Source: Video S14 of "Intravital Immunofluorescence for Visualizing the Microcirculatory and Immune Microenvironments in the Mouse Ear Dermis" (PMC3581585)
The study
The authors surgically expose the dorsal ear dermis of living, anaesthetised mice (BALB/c unless noted), stain it with antibodies in place, and film immune cells among vessels and matrix with a wide-field fluorescence stereomicroscope, which gives no optical sectioning in depth.

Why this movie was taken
It films the skin's own leukocytes, for comparison with other cell types laid onto the ear. Collagen IV staining marks basement membrane, which outlines blood and lymphatic vessels, fat cells, nerves and muscle. CD45 marks all leukocytes, including dermal dendritic cells and macrophages. The tissue was stimulated with anaphylatoxins (mouse serum activated by cobra venom factor). The caption calls collagen IV white, but the frames are green and red; green is most likely collagen IV and red CD45, though this is not stated. Single panel; stated duration 90 min, 469 frames. The printed clock is partly cut off. Scale bar 50 µm.

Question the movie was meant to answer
How do CD45-labelled cells in the dermis behave after this stimulation, and how do they interact with the surrounding vessels?

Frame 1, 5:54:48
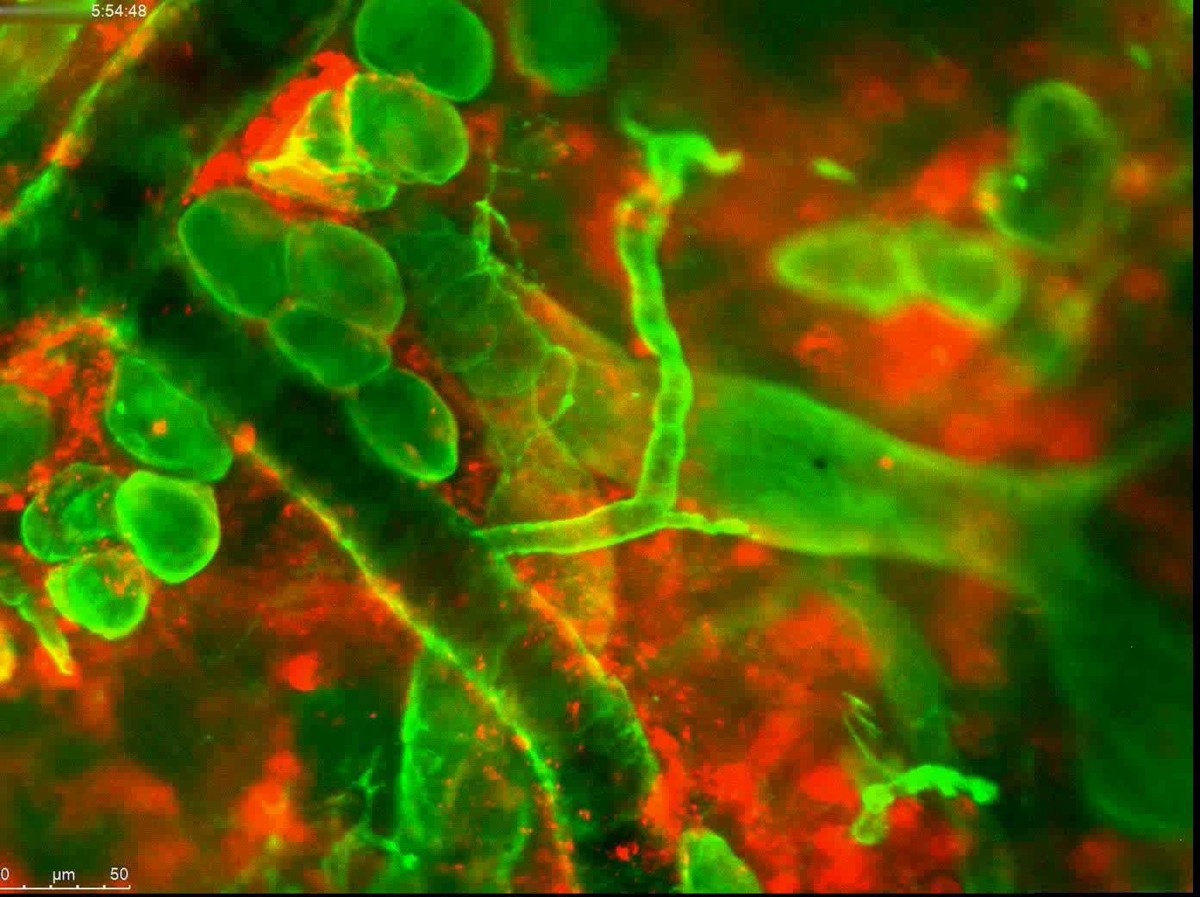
The ear dermis is a vascular connective tissue where resident leukocytes live among vessels and fat cells, each enclosed by basement membrane. Taking the outlining signal as collagen IV and the other as CD45, an assignment that fits the anatomy, fat cells appear as rounded shells clustered along a wide vessel. That vessel has stained walls and a dark lumen, probably because blood absorbs light and the antibody, applied from outside, stays out. A capillary-sized tube meets its wall, and a broad, tapering sleeve beyond it could be a lymphatic or a vein.

Dermal macrophages and dendritic cells normally sample the matrix around these structures, while blood leukocytes enter mainly through venules. The anaphylatoxins C3a and C5a are known to activate mast cells and myeloid cells, and C5a strongly attracts neutrophils. The experiment asks whether CD45-positive cells here migrate, change shape or engage the vessels.

At this point leukocytes already populate the interstitium: CD45 fills the gaps between fat cells, dots the vessel borders, and forms a large patch against a fat-cell pair, probably several cells or one out of focus. Small CD45-positive spots may be cell processes or fragments. Without depth sectioning, overlap does not prove contact, and one frame cannot separate residents from recruits or show motility.

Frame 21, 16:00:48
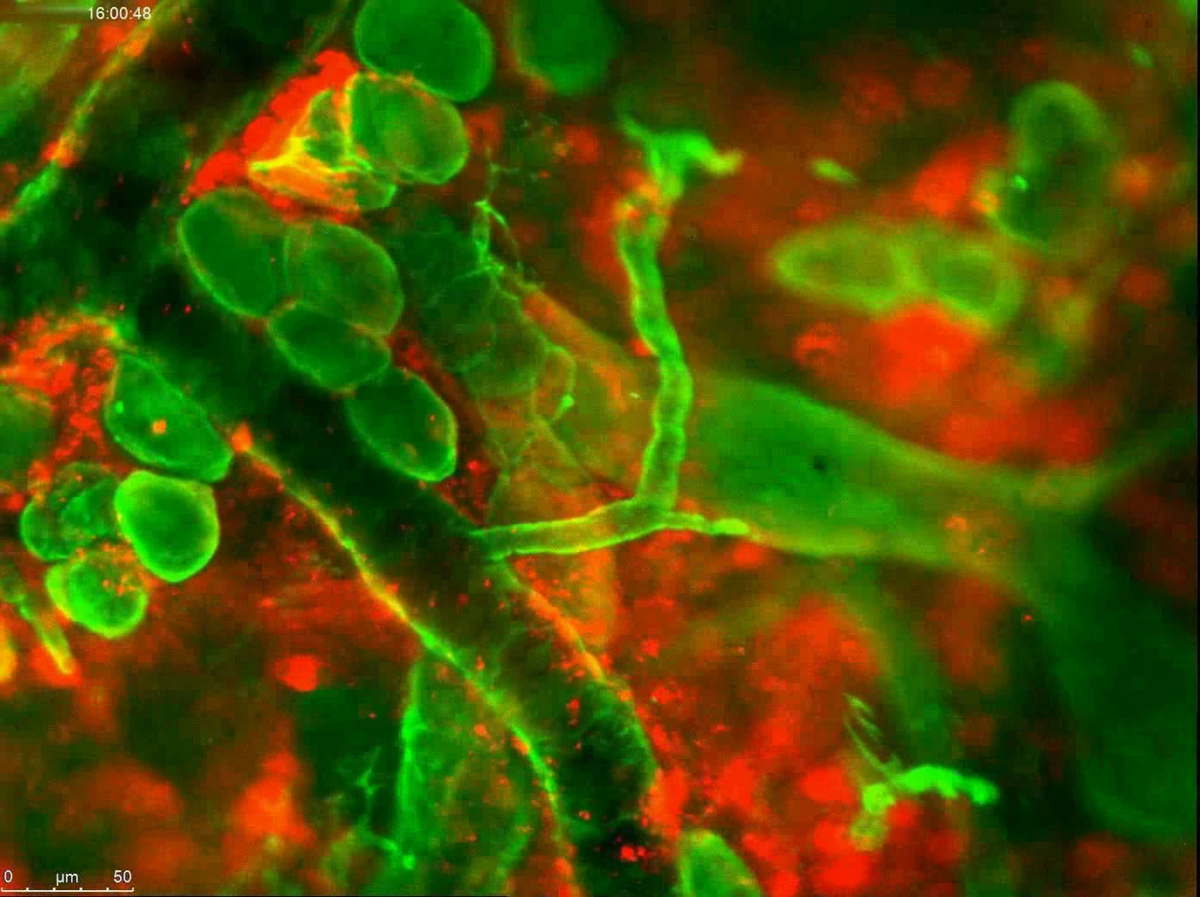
A leukocyte is now crawling and turning, while most CD45-positive cells stay put. A small CD45-positive cell over the broad sleeve rounds, elongates and moves about 28 µm along the upper border toward the tapering end by 16:00:19. That pace, near 5-6 µm/min, fits amoeboid crawling driven by actin turnover and is far too slow for blood flow. It then turns and heads across the sleeve, covering about 20 µm toward the opposite border by the end, so the spot near that border is the same cell.

The clock advances only two to three seconds per image during the turn, against about 25 seconds before, yet the cell's step per image is unchanged at about 2.5 µm. The clock probably lags there, and the cell need not have sped up.

The cell could be crawling over the basement membrane, inside a lymphatic or in the layer above; wide-field imaging cannot tell. C5a may have triggered the movement, but one turning track shows neither chemotaxis nor cell type. The large CD45 masses and most wall-associated signal hold position, as sessile macrophages would, and no vessel crossing is visible.

The earlier clock reading lost its leading digit: it was 15:54:48.

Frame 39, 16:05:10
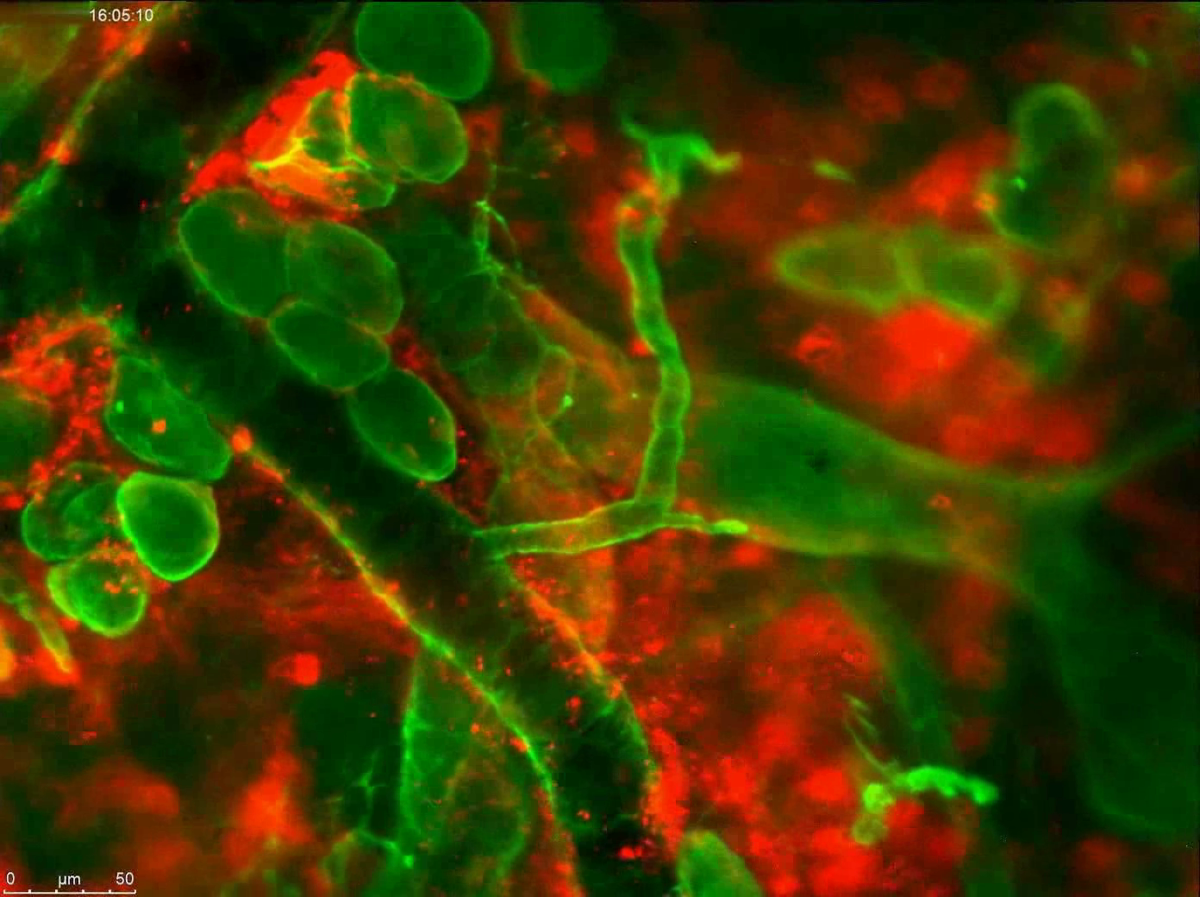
The leukocyte on the broad sleeve completes its crossing and then reverses. It reaches the sleeve's lower border by about 16:01:05, changes shape there, and crawls back about 18 µm toward the midline by 16:05:10. The return runs near 4 µm/min and slows at the end while the outline keeps changing. Slowing and turning fit amoeboid motility, in which actin protrusions form on a new side of the cell. A cell that crosses the sleeve and comes back gives no support for steady chemotaxis, though one cell cannot exclude it.

The cell can be followed from image to image through the stretch where the clock advances only two to three seconds per image. Its steps there match those at the normal interval, so a lagging clock explains the apparent speed better than a second cell.

The large CD45 masses remain anchored. CD45-positive grains beside the wide vessel look crisper and more numerous, but collagen IV dims broadly at the same time, so contrast, focus or bleaching could explain this; it is not evidence of recruitment. No leukocyte visibly crosses a vessel wall.

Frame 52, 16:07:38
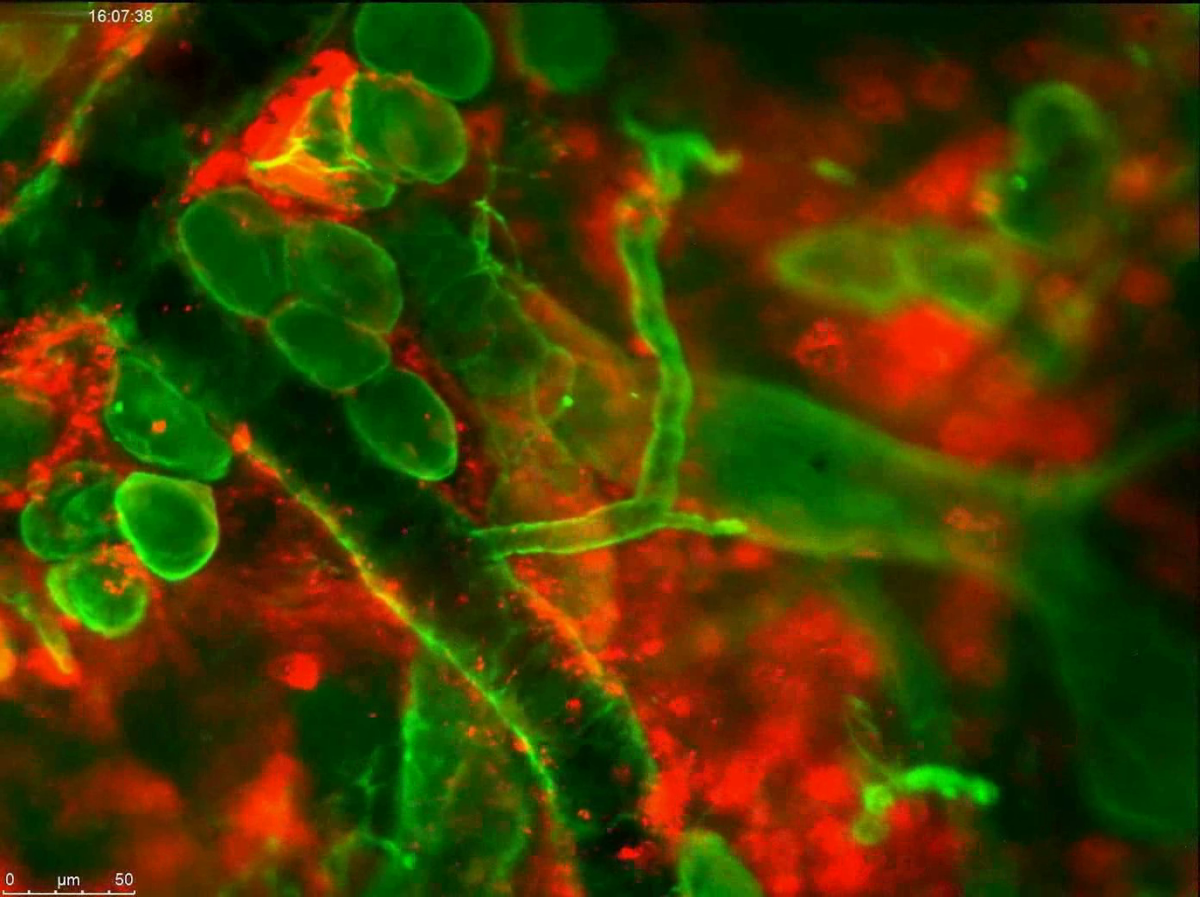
The leukocyte on the broad sleeve makes almost no headway and instead changes shape. Its body drifts only about 7 µm back toward the lower border, while from about 16:07:26 it puts out a CD45-positive extension roughly 12 µm long toward the tapering end. Body and extension together form a ragged, lacy patch about 20 µm across. A protrusion without matching body movement fits a leukocyte probing its surroundings, probably with actin-driven processes on the sleeve's basement membrane or the matrix over it. A neighbouring object coming into view could imitate the extension.

From 16:07:19 the clock again advances only two to three seconds per image without any change in how much cells move per image, so it probably lags and the slow drift took longer than the printed two and a half minutes.

A second CD45-positive cell, beside the paired fat cells, also becomes more lacy but barely shifts, so it may be ruffling in place. Several collagen IV strands change sharpness too, so a small focus shift could exaggerate both shape changes.

The large CD45 masses and vessel-border signal stay put, and no leukocyte visibly crosses a wall.

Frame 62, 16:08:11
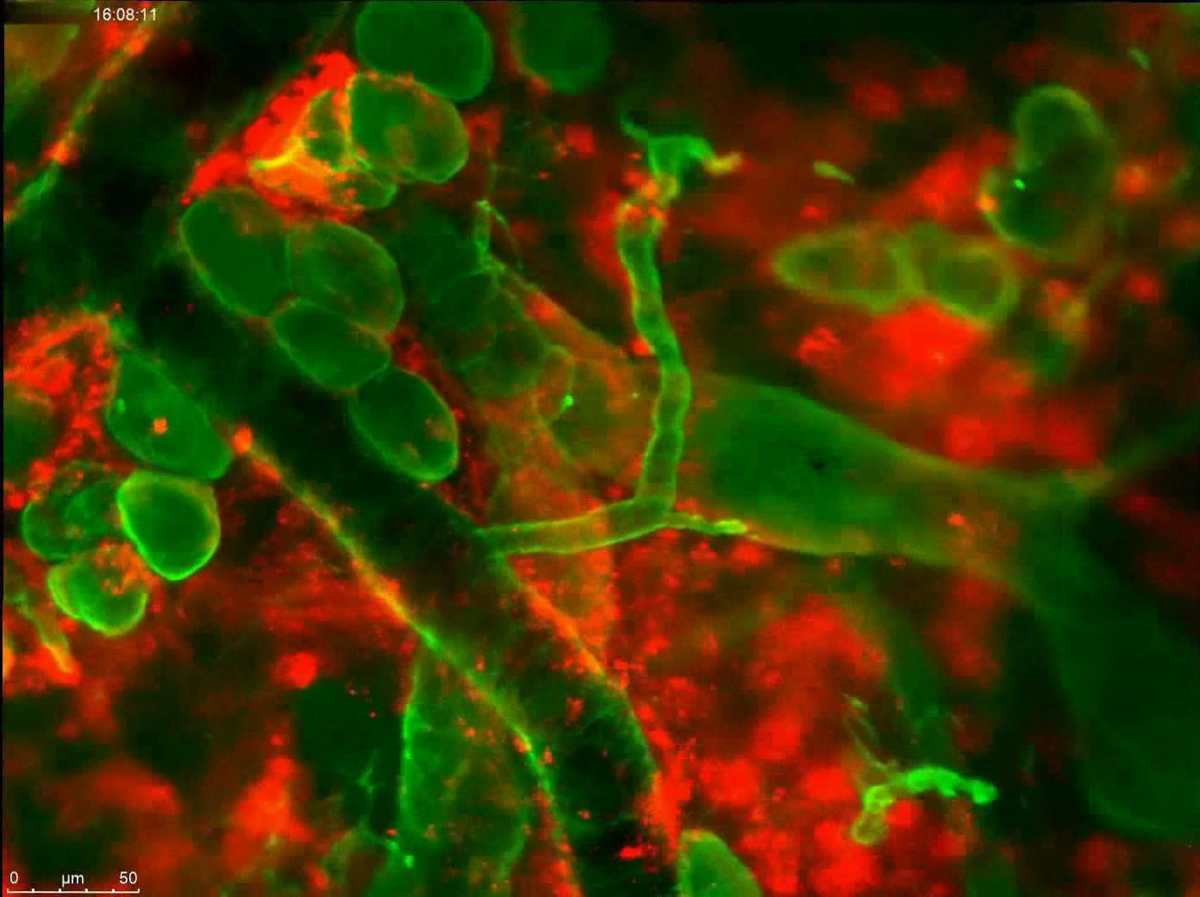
The leukocyte on the broad sleeve is arrested. Its CD45 body shifts by only about 2 µm before the last image. The clock gives this interval half a minute, but it advances two to three seconds per image while the tissue changes per image as much as usual, so the pause probably lasted about four minutes. At the earlier crawling pace the cell would then have gone some 20 µm, so the arrest looks real. It stays a lacy patch with loose signal on the side toward the tapering end.

In the last image the cell appears as a compact spot in the same place. Retraction of its protrusions could contribute, but the cell beside the paired fat cells becomes more solid at the same moment, and capillary edges and fat-cell basement membranes sharpen too. A focus change explains all of this more simply, so outline alone is a poor guide to ruffling here.

CD45-positive grains beside the wide vessel also look crisper, so they are not evidence of recruitment. The large CD45 masses stay anchored, and no leukocyte visibly crosses a wall.

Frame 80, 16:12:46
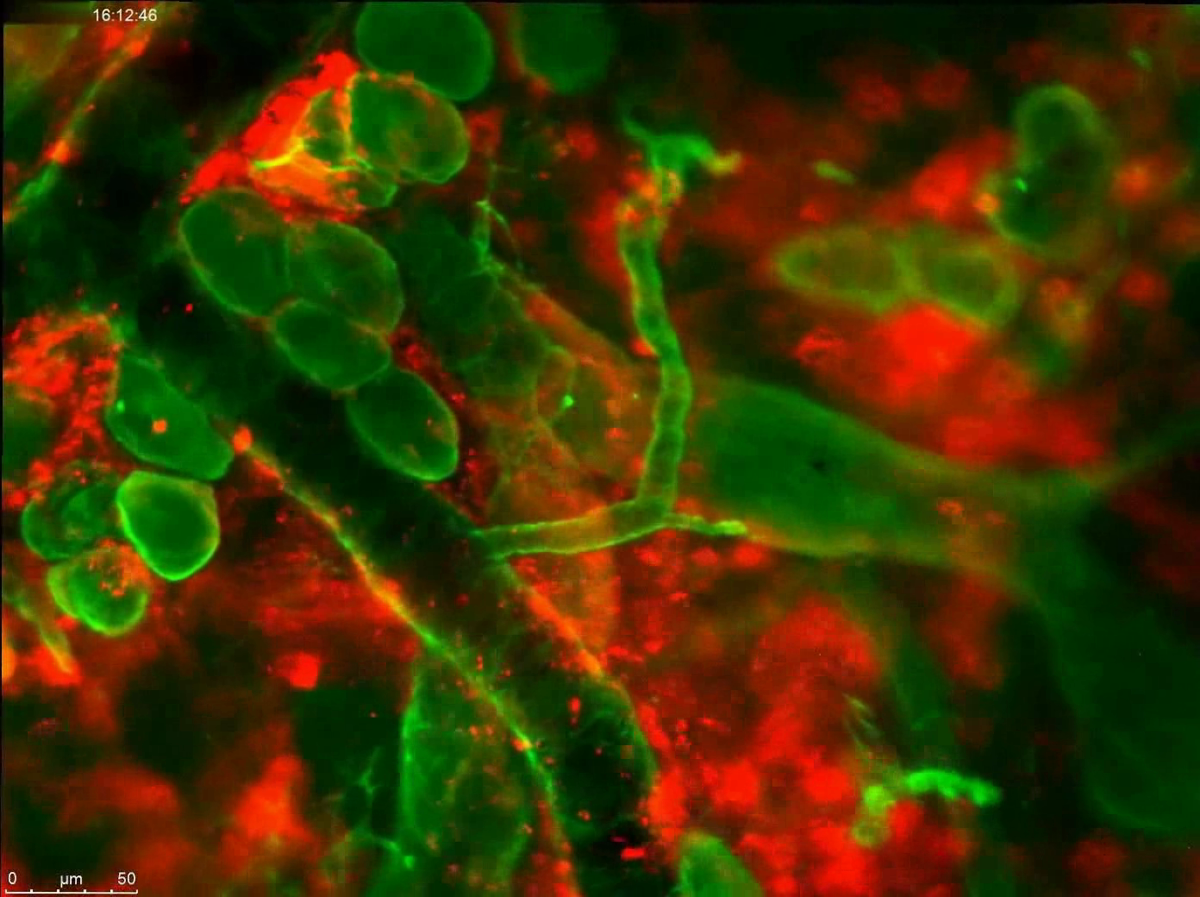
The leukocyte on the broad sleeve stays mostly arrested. Its CD45 spot shifts less than about 5 µm over the whole interval, nearly all of it in the last few images, when it edges toward the midline and looks looser. Probing in place fits, although focus could alter its outline. Long arrests like this fit stop-and-go searching and again give no support for steady chemotaxis.

A second leukocyte probably begins crawling in the matrix between the wide vessel and the sleeve. From 16:12:27 a CD45-positive profile stretches into a streak roughly 20 µm long, contracts and shifts about 13 µm toward the sleeve in eight images. The clock advances only two to three seconds per image here, yet the change per image is no greater than at the normal interval, so it probably lags; at 25 seconds per image the pace would be about 4 µm/min, ordinary amoeboid crawling. Fluid need not be invoked. Other small profiles nearby rearrange too irregularly to follow. Small spots over the wide vessel's dark lumen could lie inside or above it.

The large CD45 masses remain anchored, consistent with sessile residents, and no leukocyte visibly crosses a wall.

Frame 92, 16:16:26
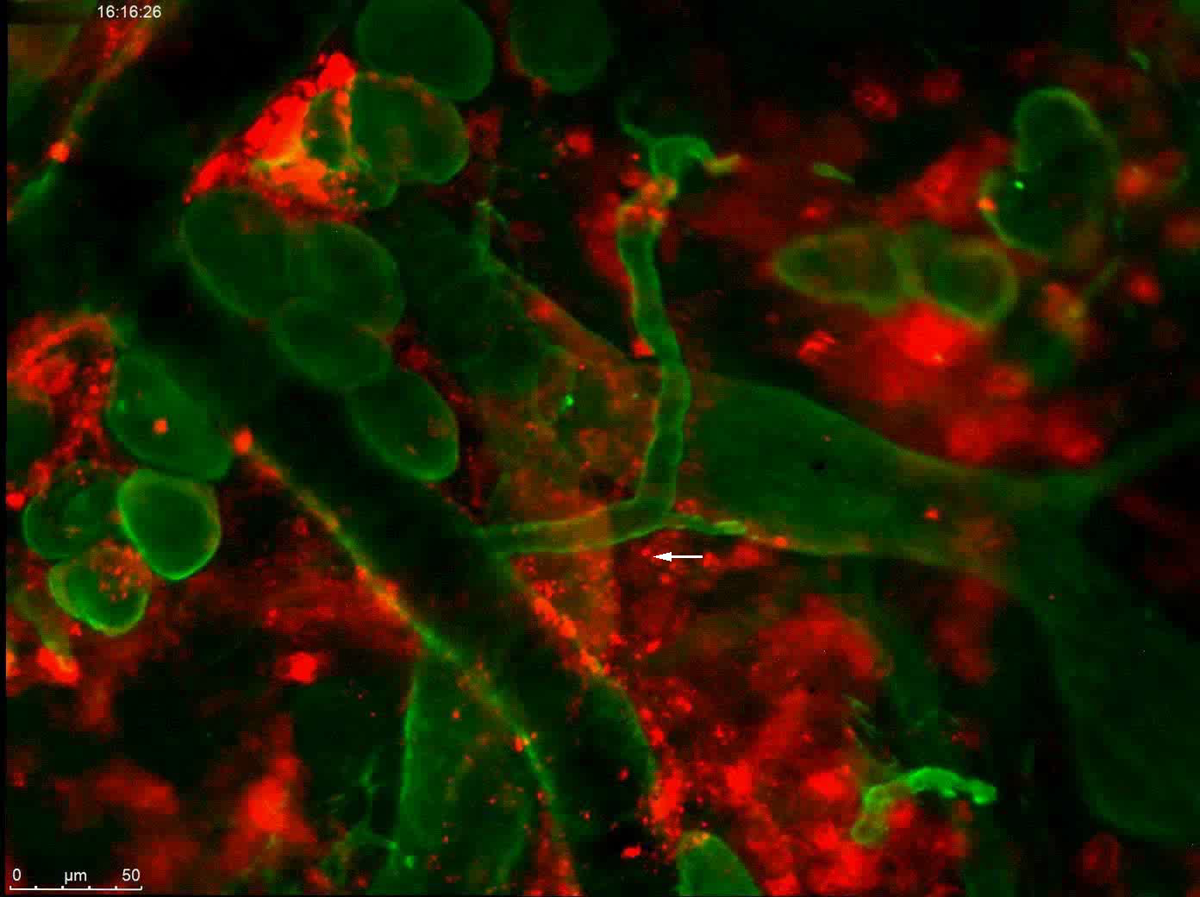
Two leukocytes crawl while the one picked out by the authors' arrow waits. The arrowed CD45-positive cell lies in the matrix below the capillary branch, between the wide vessel and the sleeve, and moves no more than about 2 µm.

Deeper in that matrix, the elongated leukocyte that had begun to move continues roughly 20 µm toward the sleeve, ending against CD45-positive cells beside the capillary stub. Its pace, about 5 µm/min, fits amoeboid crawling. The sleeve leukocyte also shifts, withdrawing about 7 µm from the tapering end as a small ring before the view changes, so its arrest has ended.

In the last image, haze drops throughout the tissue and more discrete CD45 spots stand out, including one on the sleeve's border near the capillary stub. It could be a cell that crawled in, but it may simply have been hidden before, so the spots do not demonstrate recruitment.

The large CD45 masses stay anchored, and no leukocyte visibly crosses a wall.

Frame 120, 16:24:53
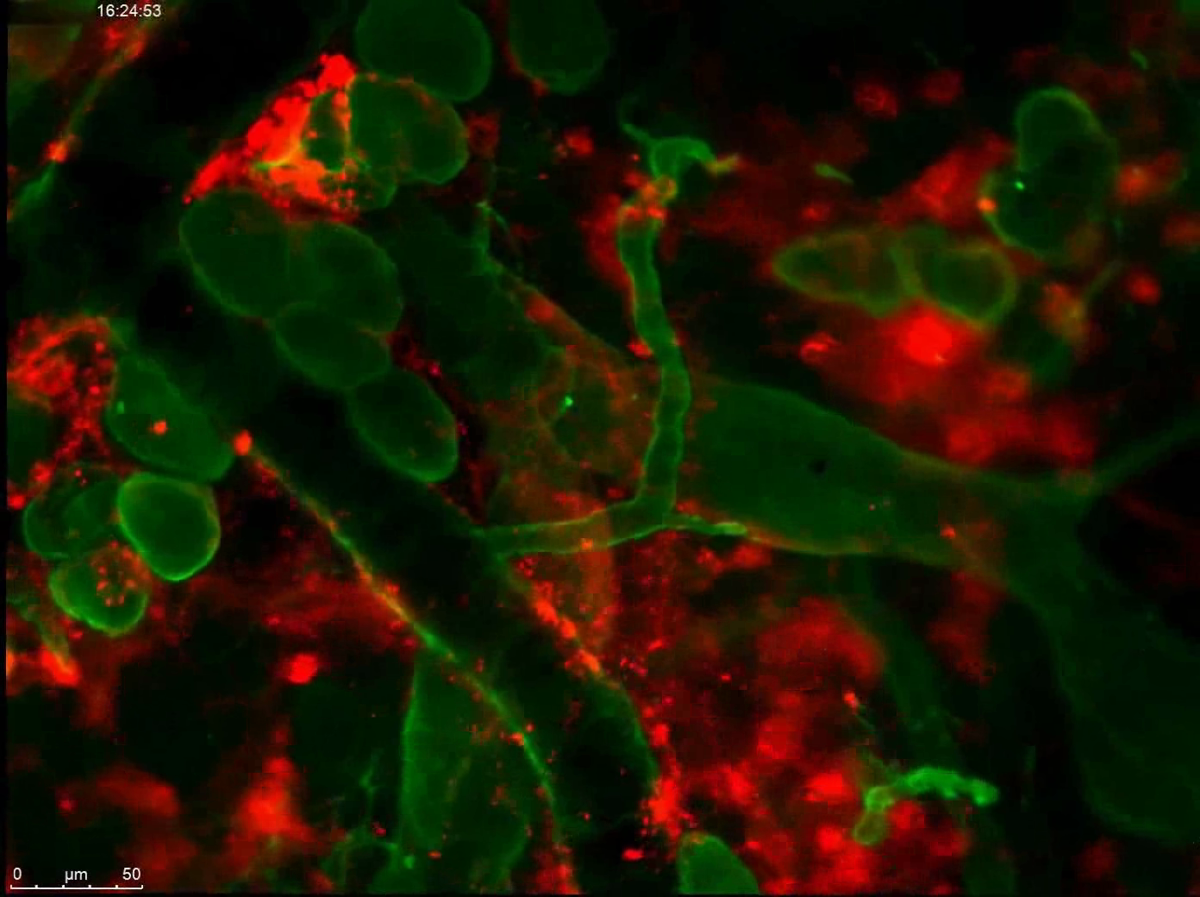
The arrowed leukocyte sets off, crawling about 20 µm toward the wide vessel between 16:17:17 and 16:21:57, at up to 8 µm/min. It stretches out, passes the sharp edge of a faint, blunt collagen IV lobe below the capillary branch and stops near the capillary's lower wall. The lobe may be part of the same broad structure as the sleeve, so this could be a vessel entry, but it could also be passage above or below. At the very end the cell begins to overlap the capillary.

A second leukocyte leaves the sleeve's lower border near the stub and crawls about 29 µm into the matrix by 16:19:24, near 10 µm/min, then merges with a dense CD45 mass.

The sleeve leukocyte moves about 8 µm toward the tapering end, pauses, then crawls about 12 µm toward the lower border, stopping beside a hazy CD45 patch there. Opposite headings among these three cells argue against one shared gradient. The clock advances only two to three seconds per image around 16:22:40 while motion per image is unchanged, so paces there are uncertain.

The large CD45 masses stay anchored, and no leukocyte visibly crosses a blood-vessel wall.

